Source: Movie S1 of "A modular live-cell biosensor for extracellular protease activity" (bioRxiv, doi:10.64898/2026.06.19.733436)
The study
The authors build genetically encoded sensors, based on the transmembrane protein neuregulin (NRG), meant to turn the cutting of a protein outside the cell into a fluorescent signal inside it, and test them in living human cells.

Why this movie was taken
It tests the first sensor design against a control in HEK293T cells. Both proteins carry mEGFP outside the cell, a TEV protease cleavage site (TEVs) and FusionRed (FR) inside the cell. The sensor (right block, NRG) has the neuregulin core, a substrate of the intramembrane protease γ-secretase; the control (left block, CD28FL) has full-length CD28, which is not a substrate. Top row: PBS added; bottom row: 20 U recombinant TEV protease (TEVp) added, both at time 0. Columns in each block: overlay (mEGFP cyan-blue, FR magenta), mEGFP alone and FR alone in grey. Live spinning-disk imaging; printed clock from -10 to 98 min, 55 frames, about 2 min apart. Scale bars 10 µm.

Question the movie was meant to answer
How do the level and location of mEGFP and FR change over time, if at all, in each of the four conditions?

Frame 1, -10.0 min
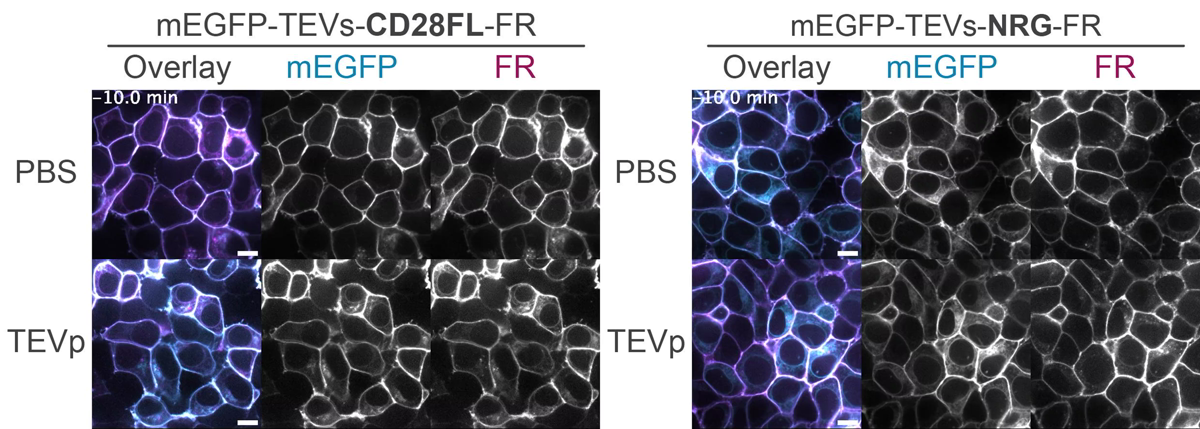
HEK293T cells here carry a single-pass membrane protein with a tag on each side: mEGFP and the TEV site face the medium, and FR faces the cytosol. TEVp added to the medium should cut mEGFP off surface molecules. In the sensor, shedding the ectodomain should leave a short neuregulin stub. γ-secretase generally prefers such stubs, and cutting within the membrane would free the FR-tagged tail; neuregulin tails can enter the nucleus in other work. CD28 is not a γ-secretase substrate, so its FR should stay anchored even if mEGFP is lost. PBS controls for the addition itself.

Ten minutes before addition, the proteins appear largely intact in all four conditions: mEGFP and FR trace the same cell borders, and nuclei are dark in both channels, so there is no obvious pool of released tail. Expression varies from cell to cell. Many NRG cells also hold mEGFP in a perinuclear network and a rim around the nucleus, which fits sensor still in the ER and nuclear envelope. FR is weaker there, probably because FusionRed matures more slowly than mEGFP, so young molecules are seen mainly by mEGFP. That internal pool should be out of reach of a protease that stays outside the cell.

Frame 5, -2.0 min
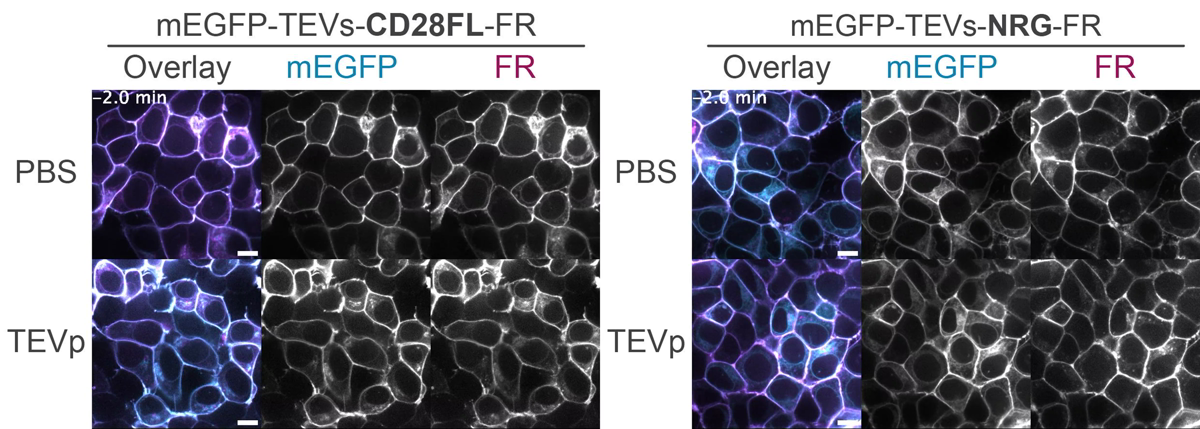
Without protease, both proteins stay essentially intact over these eight minutes. mEGFP and FR keep tracing the same cell borders in all four conditions, neither dims clearly, and nuclei remain dark in FR. Spontaneous shedding followed by γ-secretase cutting is therefore too slow, or too balanced by new delivery to the surface, to build up visible free tail. This steady baseline also means bleaching alone should not mimic a rapid loss of mEGFP later.

The cells themselves are active: CD28 cells shift slightly, fold and unfold a membrane knot where neighbours meet, and extend ruffles and thin protrusions at free edges, probably through ordinary actin turnover. Both tags move with these membranes, so local brightening there reflects stacked membrane rather than processing.

A few CD28 cells contain small FR-rich puncta that come and go. They are probably endolysosomes, where acid dims mEGFP more than FR, so FR without mEGFP inside vesicles need not mean TEV cleavage.

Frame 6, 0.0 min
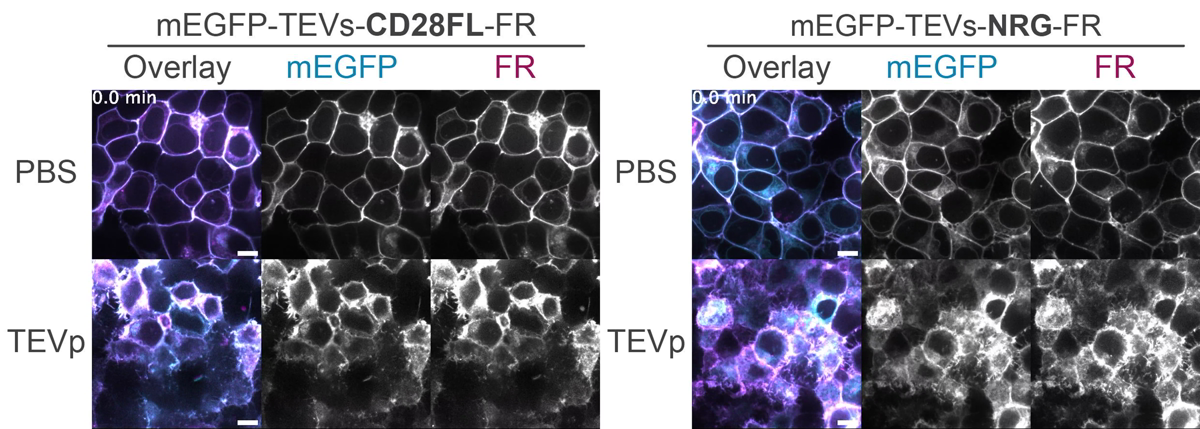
The TEVp wells are now probably being viewed near the tops of the cells, so this abrupt change cannot yet be read as proteolysis. In both CD28 and NRG cells, smooth borders give way to membrane covered in microvilli and small folds. Only some, probably taller, cells still appear as rings around a dark interior, and part of the CD28 layer drops nearly out of view. A focal shift during addition explains this best, since γ-secretase cutting cannot be the cause in CD28 cells. Real shrinkage or rounding, perhaps from the enzyme's storage buffer, could contribute; later frames should show whether the flat borders return.

The surface protrusions still carry both mEGFP and FR, so much of the protein is uncut. Their FR-leaning tint in NRG cells might be early shedding, but surface molecules already looked FR-rich compared with the ER pool. Haze over some NRG nuclei is not good evidence of released tail. PBS cells keep intact borders and dark nuclei.

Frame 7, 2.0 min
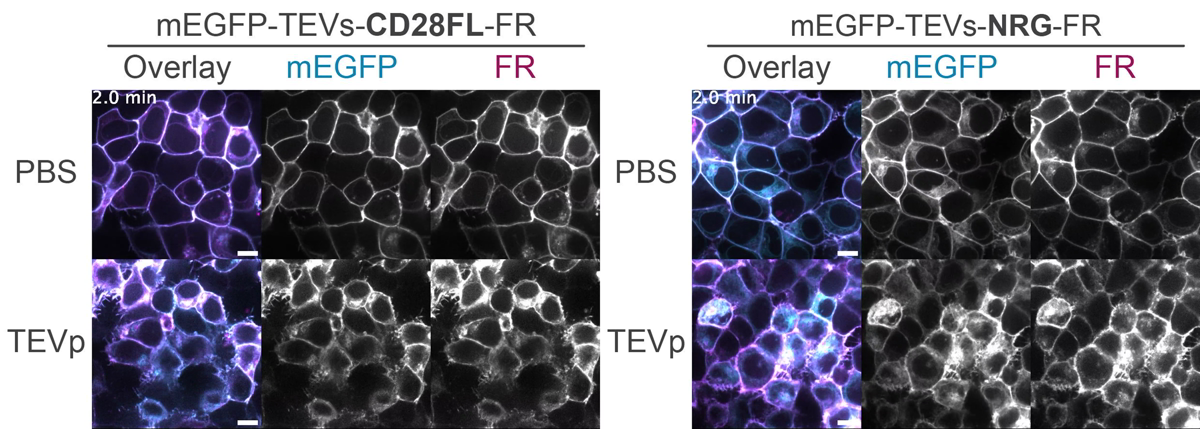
The TEVp-treated cells were not destroyed or permanently rounded: within two minutes, continuous borders around dark interiors return across much of the NRG layer, and CD28 cells that had dropped from view reappear. Recovery this fast, in both constructs, supports the focal-shift reading, with the optical plane now sinking from the microvillus-covered cell tops back into the cell bodies. It is incomplete, since some cells still show fringes of protrusions, so brightness cannot yet be compared with the baseline.

TEVp has probably begun cutting, but mEGFP still marks the borders in both constructs, so many surface molecules keep their ectodomain. NRG borders lean toward FR while the perinuclear pool stays mEGFP-rich. That fits early shedding of only the exposed molecules, but also the surface-to-ER difference seen before addition. NRG nuclei show no clear FR filling, so γ-secretase has not yet released a detectable pool of nuclear tail. PBS cells are essentially unchanged.

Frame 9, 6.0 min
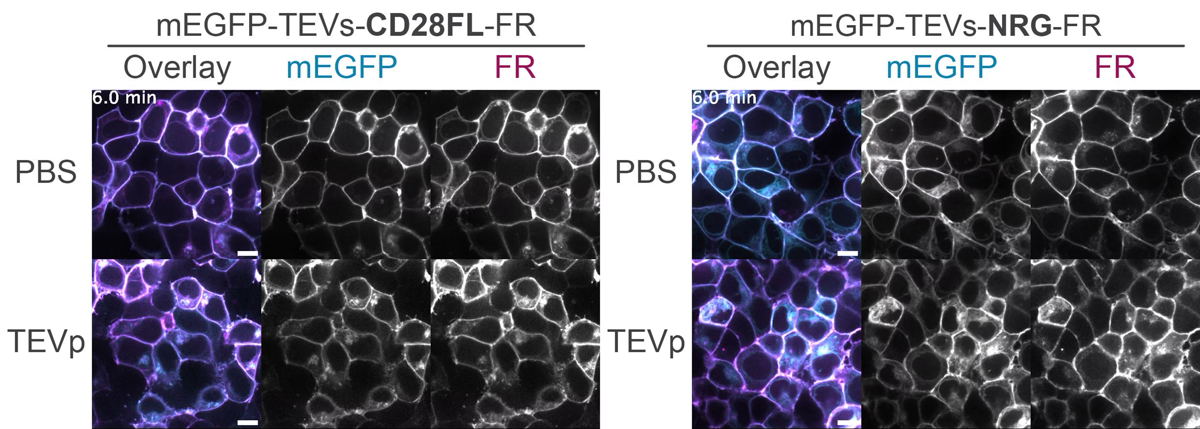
TEVp is now clearly shedding ectodomains from the CD28 surface, and probably only beginning to do so on NRG. As the optical plane settles and smooth borders return, CD28 border mEGFP falls to about 70% of its pre-addition level by 6 minutes while FR on the same borders stays near 100%. Refocusing alone should affect both tags together, and the PBS cells keep their mEGFP-to-FR balance, so selective loss of the outer tag is the better reading. In NRG cells both tags are still within a few percent of baseline, with only a slight lean toward FR, so shedding there is slower or harder to see next to the bright internal pool.

The mEGFP that persists best lies inside cells, in the ER-like network of NRG cells and in patches beside the nucleus in CD28 cells, probably ER or Golgi. That is expected if TEVp stays in the medium and reaches only exposed molecules.

The two constructs have not yet diverged in FR. FR stays at the membrane, and the slightly brighter NRG nuclei cannot be separated from the incomplete refocusing, so shedding seems to run ahead of any detectable γ-secretase release. Stubs may need time to meet the enzyme, or freed tail may still be too dilute to see.

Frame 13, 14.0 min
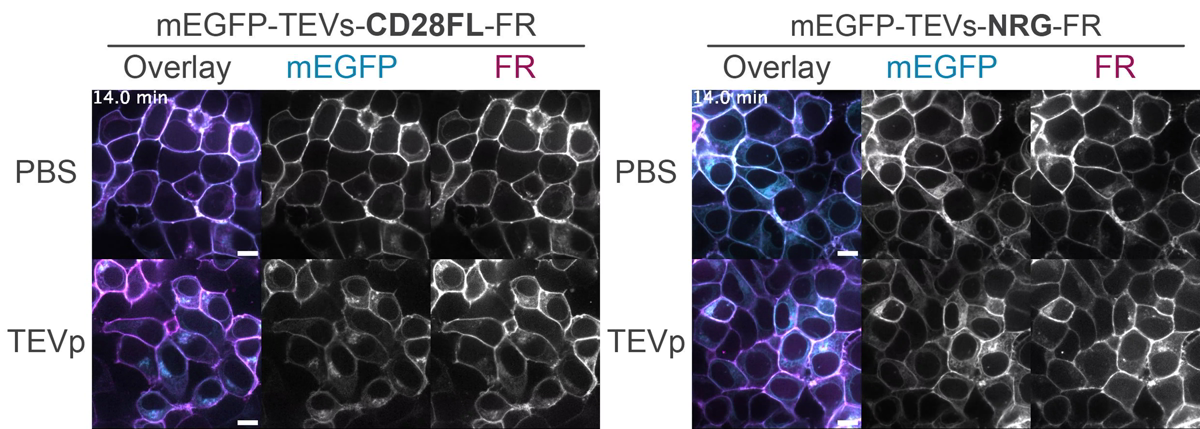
The two constructs now diverge in FR, as expected if γ-secretase is acting on the stubs TEVp leaves behind. Shedding continues in both: border mEGFP is down to roughly half in CD28 cells and three quarters in NRG cells. FR behaves differently. CD28 cells keep about 95% of it on sharp borders around dark nuclei, whereas NRG borders have lost about a fifth.

The freed NRG tail is harder to see than the loss from the border. From about 6 to 14 minutes nuclear FR sits only about 10% above its pre-addition level in a typical cell, and up to about a quarter above it in the brightest ones, as a faint diffuse haze over cytosol and nucleus. Haze scattered from the membrane should have dropped together with the mEGFP haze in the same nuclei, which falls by about a fifth, so a small pool of free tail is the likely explanation. It is not still climbing, however, and settling focus probably contributed to the first part of it.

Nuclei of PBS-treated NRG cells do not brighten, which argues against spontaneous release. mEGFP persists in the ER-like network, the nuclear rim and the CD28 juxtanuclear patches, supporting the view that TEVp reaches only exposed molecules.

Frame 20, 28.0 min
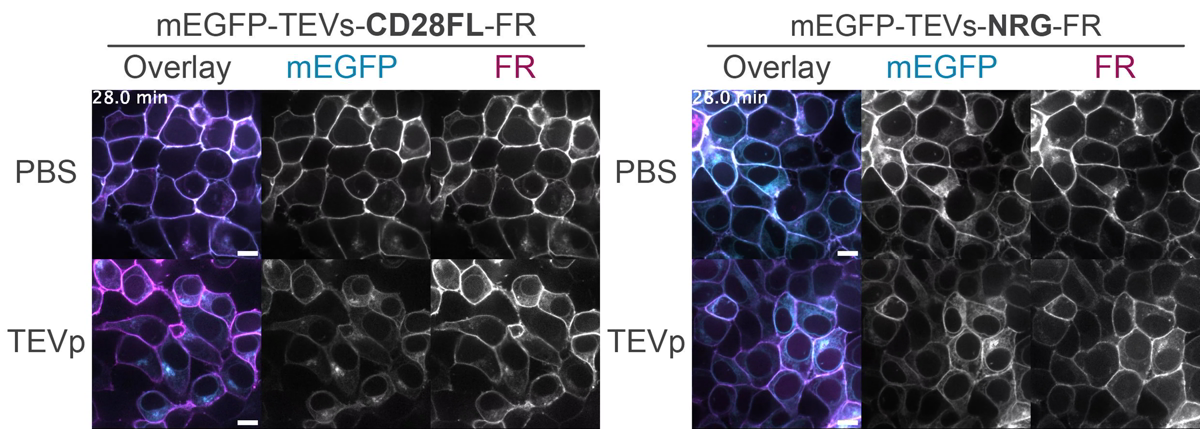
Γ-Secretase is now probably releasing the FR-tagged tail in most TEVp-treated NRG cells, seen mainly as FR leaving the membrane. Between 14 and 28 minutes their border FR drops from about 80% to under 60% of the starting level, while PBS borders stay above 90%, so bleaching cannot explain it. Diffuse FR does not rise in step. It holds level in nuclei of the brightest cells and already sags in dimmer ones, so the nucleus gains only relative to the fading border. Freed tail therefore reaches cytosol and nucleus, but is diluted or lost about as fast as it is made, and nothing holds it in the nucleus.

CD28 cells lose about 70% of border mEGFP, yet FR stays sharp there at more than 85% and nuclei stay dark: shedding alone does not free the tail. PBS-treated cells keep both tags on their borders.

Release is uneven. One small but tall NRG cell, which filled with bright membrane when the plane lay higher, has lost only about a fifth of each tag from its rim, perhaps because TEVp reaches it poorly. mEGFP persists in the ER-like network of NRG cells and in compact, probably Golgi, patches in CD28 cells.

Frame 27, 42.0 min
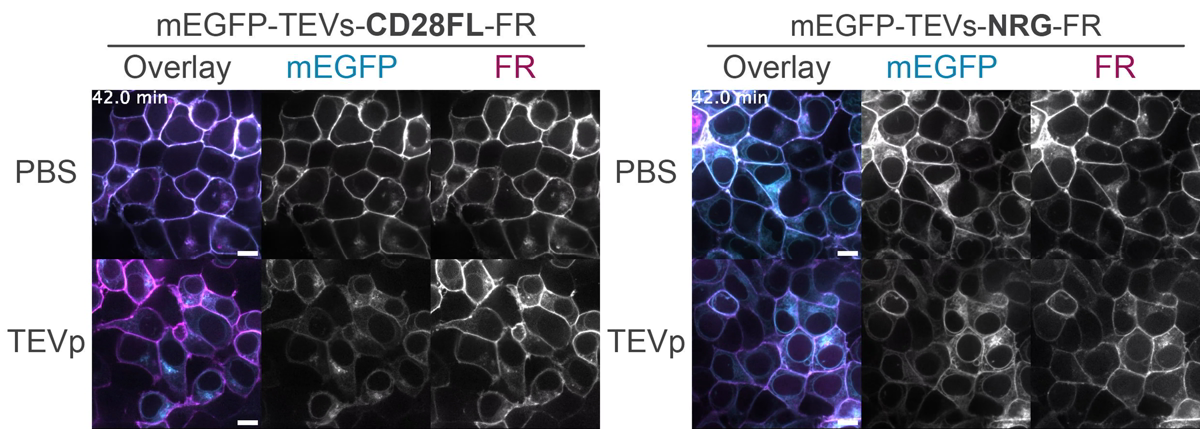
The TEVp-treated NRG cells are now losing the freed tail faster than they make it. Diffuse FR in their nuclei falls during this interval to about three quarters of its pre-addition level, even in the brightest cells, and border FR settles near half. Total FR in the layer has dropped by more than a quarter while the PBS-treated NRG layer barely changes, so dilution within the cell is not enough: degradation of the freed tail is the likely cause. Border mEGFP no longer falls much, and it remains strong in the ER-like network, a reserve TEVp still has not reached. The small cell noted earlier still has a bright two-tag rim, although both tags are slowly fading there.

CD28 cells sharpen the contrast: their borders shift and grow short protrusions, yet FR stays on them around dark nuclei, while mEGFP persists mainly in juxtanuclear patches. The stub itself is stable when γ-secretase cannot cut it.

PBS cells keep both tags at their borders. In the CD28 layer the earlier membrane knot has opened into a smooth, round cell profile, probably a cell pushing into this plane. In one NRG cell an mEGFP-rich membrane mass, probably ER or Golgi, gathers against the nucleus from about 36 minutes and dents its rim.

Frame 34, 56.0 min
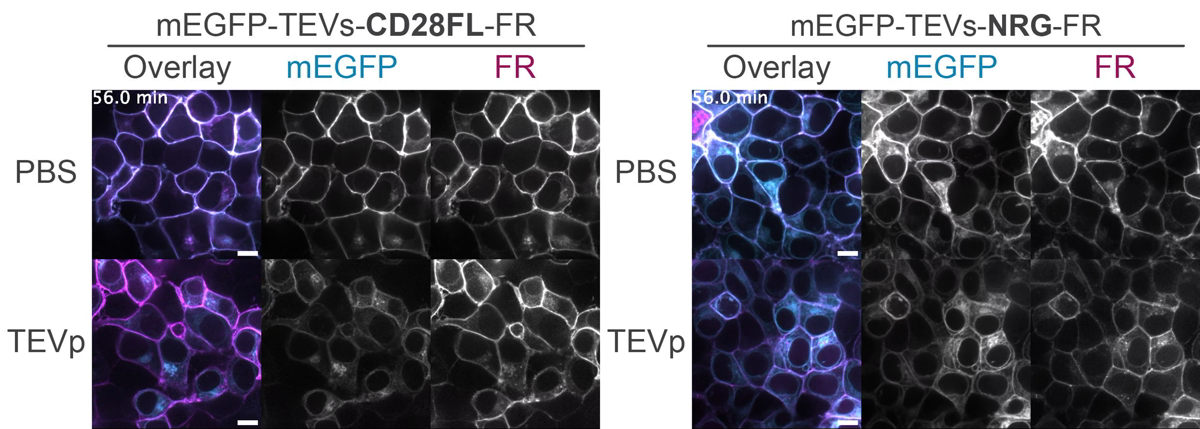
The TEVp-treated NRG cells keep losing free tail, now below where they began. Nuclear FR falls to about two thirds of its pre-addition level and border FR to about 45%, while PBS-treated cells hold theirs, so the faint diffuse pool is being cleared rather than maintained. The drain from the border is slowing, which suggests that most of the exposed stub has already been cut and only fresh delivery feeds the reaction. mEGFP does not return to most borders although the ER-like network stays bright, so TEVp is probably still active and cuts new molecules as they emerge.

The exceptional small cell still has a rim carrying both tags, but its FR now fades more than its mEGFP. The bright membrane patches along its inner edge were already present before TEVp, so they are not a response to it. Some of the rim mEGFP may be ER pressed against the surface, sheltered from TEVp.

CD28 cells keep FR on their moving borders around dark nuclei, with mEGFP mainly in juxtanuclear patches, so the stub remains anchored. PBS layers keep both tags. In the PBS-treated NRG cell with the dented nucleus, the membrane mass narrows by 54 to 56 minutes to a strand reaching into the nuclear area while the rim stays whole, as might happen if microtubules pull the envelope inward in prophase.

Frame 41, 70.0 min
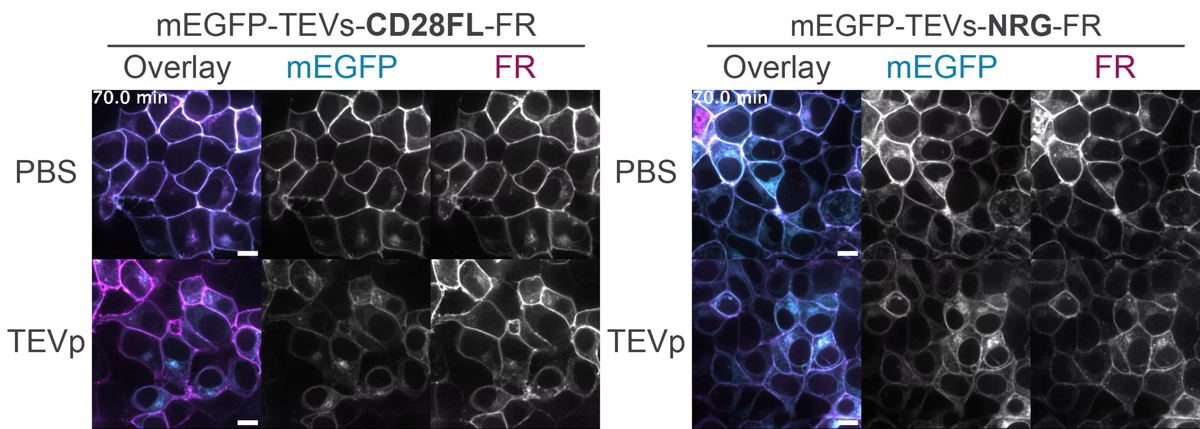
The clearest new event is probably mitotic entry in the PBS-treated NRG cell with the dented nucleus, separate from the sensor response. Membrane strands lie deep within the nuclear area by 58 to 60 minutes and multiply by 66, while the smooth mEGFP-marked rim around them stays intact. By 68 minutes the rim has collapsed into folds, and by 70 a tangled network fills the space. Nuclear envelope breakdown between 66 and 68 minutes, with ER membranes entering that space, explains this best.

The TEVp-treated NRG layer is approaching its end state. Border FR has almost stopped falling, at a little over 40% of the starting level, and nuclear FR has sunk to about 60%, so the diffuse pool is now less bright than before TEVp. The ER-like mEGFP pool is still bright and the small cell still carries both tags. CD28 cells reshape their edges but keep FR there, with mEGFP mostly internal.

One PBS-treated NRG cell at the field edge holds a strong, clumped FR signal with little mEGFP. It consists of rounded granules packed in the cytoplasm, some already visible before addition. Lysosomes, where acid and proteases remove mEGFP fluorescence sooner than FR, are the likely explanation, so it is not evidence of freed tail.

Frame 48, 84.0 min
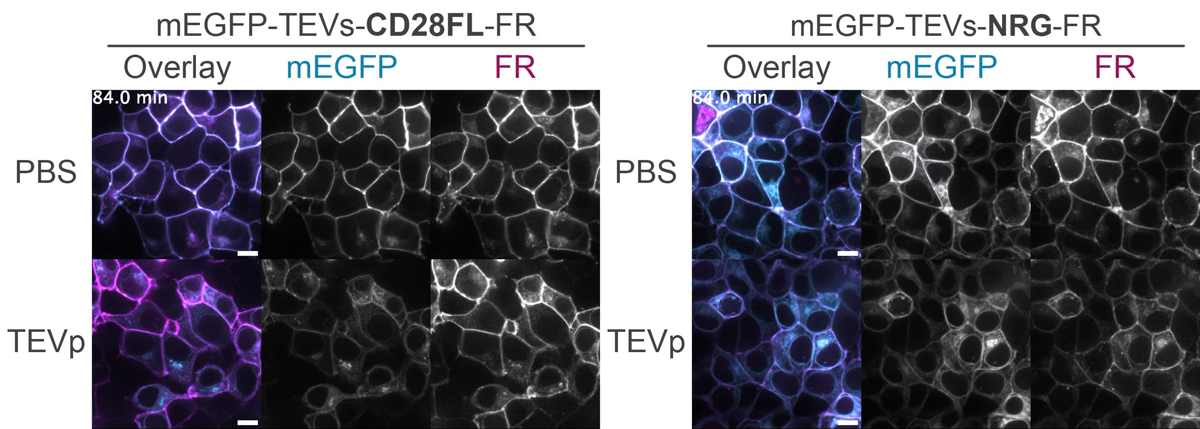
The probable mitotic cell in the PBS-treated NRG layer is now rounding fully, which strengthens the reading of mitotic entry. Its outline becomes nearly circular by about 76 minutes and stays so to 84, while the coarse membrane strands inside give way to a finer, more even haze. ER probably spreads through the space once closed off by the nuclear envelope as cortical tension rounds the cell. No cleavage furrow is visible, so it has not begun to divide.

The sensor response itself barely changes. TEVp-treated NRG cells keep weak border FR, a little over 40% of the starting level, and a mEGFP-rich ER-like pool. Their nuclei are now as dark in FR as those of PBS-treated cells, apart from a few bright expressers, so little free tail remains. CD28 cells keep FR on their shifting borders around dark nuclei, so their stubs still resist release.

The PBS-treated NRG cell at the field edge has moved further into view, and a smooth, dark nucleus is now visible beside its FR mass. This places the granules, and the rounded FR-free gap among them, in the cytoplasm: probably packed endolysosomes with a vacuole, rather than tail in the nucleoplasm.

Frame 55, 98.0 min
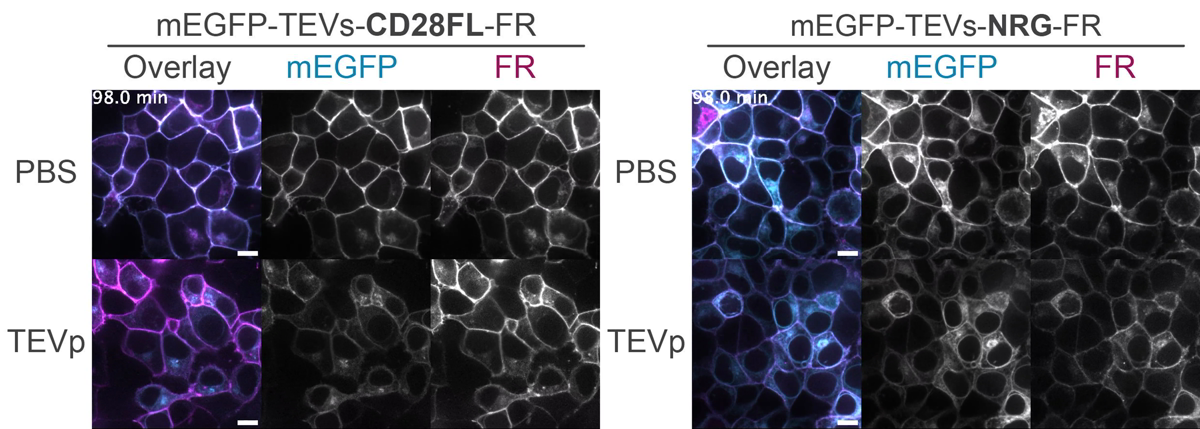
The two constructs finish in distinct states. TEVp-treated NRG cells have lost more than half of their border FR, and their nuclei are dark in FR again, at a little over half of the pre-addition level. CD28 cells have lost about three quarters of border mEGFP, yet keep nearly 80% of border FR, little less than CD28 cells in PBS, on borders that keep reshaping around dark nuclei. Shedding therefore happens in both, while loss of the tail from the membrane depends on the neuregulin core, as expected for γ-secretase, although no inhibitor was tested here. Total FR in the NRG layer is down by nearly half while its PBS control is unchanged, so most freed tail seems to have been degraded rather than merely spread out or stored in the nucleus. The mEGFP-rich ER-like pool persists, so TEVp still seems confined to the outside.

PBS layers keep both tags on their borders. The probable mitotic cell stays round with no furrow, about 30 minutes after the apparent envelope breakdown, so it is probably still before anaphase. The NRG cell at the field edge keeps its cytoplasmic FR granules beside a dark nucleus.

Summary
Both proteins span the plasma membrane, with mEGFP outside and FR inside. Before addition (-10 to 0 min), both tags share the cell borders and nuclei are dark; NRG also has an mEGFP-rich, ER-like pool. At 0 to 2 min, the TEVp wells are disturbed, probably by a focal shift. CD28 then loses border mEGFP quickly, to about 70% at 6 min, 30% at 28 min and a quarter at 98 min, which fits ectodomain shedding; its FR stays on the borders. NRG also loses border mEGFP, less completely because the ER-like pool lies close by. From about 10 min NRG alone loses border FR, to about 80% at 14 min, under 60% at 28 min and 45% at 56 min, after which it levels off. This is expected if γ-secretase cuts the stub. The freed tail shows only as a small, transient haze: nuclear FR is about 10% above baseline in a typical cell at 6 to 14 min (more in bright cells), holds in the brightest to about 28 min, then falls to just over half of baseline. PBS layers keep both tags at their borders; in one NRG cell the nuclear envelope probably breaks down between 66 and 68 min, and the cell rounds without dividing.

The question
With PBS, both constructs keep mEGFP and FR at the borders throughout. With TEVp, CD28 loses about three quarters of border mEGFP but keeps border FR and dark nuclei. NRG loses much border mEGFP and more than half of border FR, with no lasting FR build-up inside. The movie answers this clearly for mEGFP shedding and for the fate of border FR: compare -10 with 28, 56 and 98 min. It answers only partly for nuclear FR, whose rise is small and overlaps out-of-focus light, and for early kinetics, because of the disturbance at 0 to 2 min. γ-Secretase involvement is inferred from the CD28 contrast; no inhibitor was used here. In the paper's Movie S6, an improved sensor keeps FR on the borders when γ-secretase is inhibited.

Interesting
1. NRG tail leaves the membrane but does not accumulate: layer FR falls by nearly half while the PBS control is steady. The paper's Movie S2 shows the same sensor with a similarly small nuclear rise, whereas versions with an added nuclear localization signal roughly double or triple nuclear FR and hold it. Free cytosolic tail is probably degraded. Fairly sure of the loss, unsure of the route. Test with a proteasome inhibitor and an FR immunoblot.

2. NRG keeps a large ER-like mEGFP pool to 98 min, whereas internal CD28 mEGFP is mostly in compact, probably Golgi, patches. NRG may leave the ER slowly, limiting the sensor available for cutting. Moderately sure; expression level could contribute. Test with ER and Golgi markers, cycloheximide and a synchronized-release (RUSH) assay.

3. One PBS-treated NRG cell at the field edge holds clumped FR with little mEGFP. It could be mistaken for nuclear tail, but it is granular and lies beside a dark nucleus, so probably marks endolysosomes that have taken up sensor. Quite sure it is not nuclear, less sure of the organelle. Test with LysoTracker or LAMP1 and with bafilomycin.

